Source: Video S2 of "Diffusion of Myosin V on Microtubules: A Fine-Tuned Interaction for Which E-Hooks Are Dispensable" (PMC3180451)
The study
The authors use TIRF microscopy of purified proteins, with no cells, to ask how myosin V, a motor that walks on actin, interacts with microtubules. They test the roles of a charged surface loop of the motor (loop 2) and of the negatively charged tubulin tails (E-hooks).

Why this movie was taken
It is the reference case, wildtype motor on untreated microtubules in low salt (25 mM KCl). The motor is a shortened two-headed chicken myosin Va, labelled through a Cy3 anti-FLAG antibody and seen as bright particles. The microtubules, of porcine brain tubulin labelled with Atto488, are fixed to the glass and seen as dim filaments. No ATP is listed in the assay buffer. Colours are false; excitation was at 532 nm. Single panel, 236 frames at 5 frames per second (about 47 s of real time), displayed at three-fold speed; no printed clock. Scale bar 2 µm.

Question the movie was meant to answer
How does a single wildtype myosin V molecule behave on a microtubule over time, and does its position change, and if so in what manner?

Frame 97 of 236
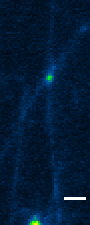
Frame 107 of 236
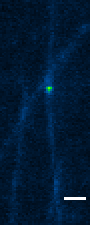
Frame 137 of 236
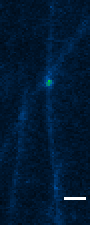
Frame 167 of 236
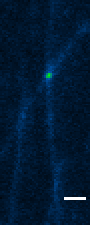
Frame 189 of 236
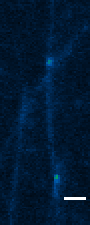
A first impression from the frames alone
One bound motor seems to switch between near-standstill and fast sliding. The motor barely moves from frame 107 to 128, then later covers about 1.1 µm in 0.6 s. The notes measured a hold within about 0.06 µm for 1.6 s; at the average 0.065 µm²/s, free sliding would give about 0.45 µm. One constant rate fits both poorly. Two bound states are possible, for example one or two heads engaged, or loop 2 contacts against a tighter binding of the head. Very brief release and rebinding could account for the fast moves. With no ATP listed, the switching need not be driven by the ATPase cycle.

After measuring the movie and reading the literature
Drifting myosin V sometimes stops dead on microtubules
A myosin V particle drifting at random along a microtubule does not move at one steady rate but stops fully for about one to two seconds and then resumes, and such stops were seen in three of the four particles tracked, one per movie.

What decides the cause is missing: many tracks per condition, single-headed motors, defined nucleotide states and faster frames. The four movies offer one particle each, so only the pattern of motion can be tested.

Without ATP listed, myosin V on a microtubule should wander thermally, and the source paper gives it one diffusion constant. I recovered linear intensity and tracked the particle through frames 8-236. The claimed standstill is real but shorter. In frames 104-112, 1.6 s, the particle stays within 0.045 um, scatter equal to localisation error. From 113 it hops as elsewhere, so 'barely moves from 107 to 128' is wrong. The fast move, 0.98 um in 0.6 s, is what ordinary diffusion can give (p about 0.2). The anomaly is the stops, not the slides.

Simulated single-rate diffusion with blur and error never made such a tight hold in 2000 tracks, and failed on kurtosis and local variance, though not on 15-frame windows. No single rate from 0.02 to 0.077 gave both hold and fast move. A two-state fit, almost immobile 23% of the time and otherwise 0.113 um2/s, reproduces both.

In all, 3 of 4 particles reject one rate. The Minus13 particle stops for 19 s at the localisation limit, arriving and leaving by diffusion; the wildtype particle on E-hook-free microtubules stops for about 6 s. The short wildtype track in 100 mM KCl does not clearly reject one rate. In the E-hook-free track two states are not enough.

Why it stops is untested. Tighter contact is the simplest reading. Local traps are the chief rival: three of six slow runs here lie near a filament crossing, and the E-hook-free stop sits 0.06 um to the side. A shift test first suggested place dependence, but switching simulated without special places gives as much (p=0.35-0.73). With few holds this does not exclude traps. Clusters cross-linked by antibody, one head against two, and brief release also remain open. Positive loop 2 charge was not needed in the one Minus13 particle.

The paper partly contains this. It counts associated particles that do not diffuse and draws trapped and diffusive states for different conditions. Its kymographs show plateaus and its histograms shoulders outside the Gaussian, yet it never describes pauses in a track. The nearest other paper opened, PMC5111058, models pauses of actively running motors. The Ali papers on myosin V diffusion were not accessible. I rate this real, repeated in few particles, and an ordinary refinement.

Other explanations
1) One D plus chance and localisation error: rejected in 3 of 4 particles (S2, S3, S4), not in S1; about 0.03 for S2.
2) Fixed traps (lattice defect, dead motor or antibody on the filament, glass contact). For: shift test p=0.019, 0.000, 0.014 (S2, S3, S4); three of six S2 slow runs lie at rows 38.6-39.1 near the filament crossing; S4 sideways shift 0.064 um; S2 and S3 holds shifted 0.019 and 0.021 um, about one SD of their neighbours. Against: the place-free switching null explains the position dependence (p=0.35-0.73), and hold sites are also passed or revisited without a long stop. This test has low power with so few holds, so not excluded; about 0.25.
3) Filament crossing as sole cause: the 104-112 hold is at row 48, about 1 um below the crossing; S3 and S4 stops are on single filaments; 0.07. It may contribute in S2.
4) Several motors or antibody cross-links per spot (inference from bivalent antibody and two tags per dimer): no clear brightness change at hold entry or exit, but a stable cluster is not excluded; about 0.2, compatible with switching.
5) One head versus two heads: untested; about 0.15, a version of the best explanation.
6) Drift, repeated frames, focus: not supported.

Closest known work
PMC3180451 (source, opened): same movie; stationary and diffusing populations and a trapped-state model across conditions. Left over: repeated stops within one track, their lengths, and one D failing.
PMC5111058 (opened by word search): theory of motors alternating between motion and a stationary attached pause. Same: two-state motion and pause. Differs: ballistic active runs, not thermal diffusion of myosin V.
PMC6713733 (opened by word search): tau model; no passage on static/diffusive interconversion found.
PMC12937800 (abstract opening only): vesicle pauses in cells.
Not accessible, hence not tested: Ali 2007 (PMC1838602; title search) and Ali 2008 (PMC2290781, title search a check, not tried by id). From memory and unverified: McVicker 2014 on tau switching between diffusive and stable binding (search a check, not found). An earlier report of these stops in those papers is possible.

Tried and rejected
Fast move as the anomaly: within one-rate expectation (p about 0.2; p=0.03 only if D=0.065 on the vertical part). Slow phase 107-128: rejected. Brightness or width change marking stops: none clear. Position shift test: suggestive, then explained by the place-free switching null. Visible bright patch or filament end at the S3 stop: none seen in the profile. Repeated frames and drift: none. Two states as a complete account of S4: fails. Ten searches found no report of these stops.

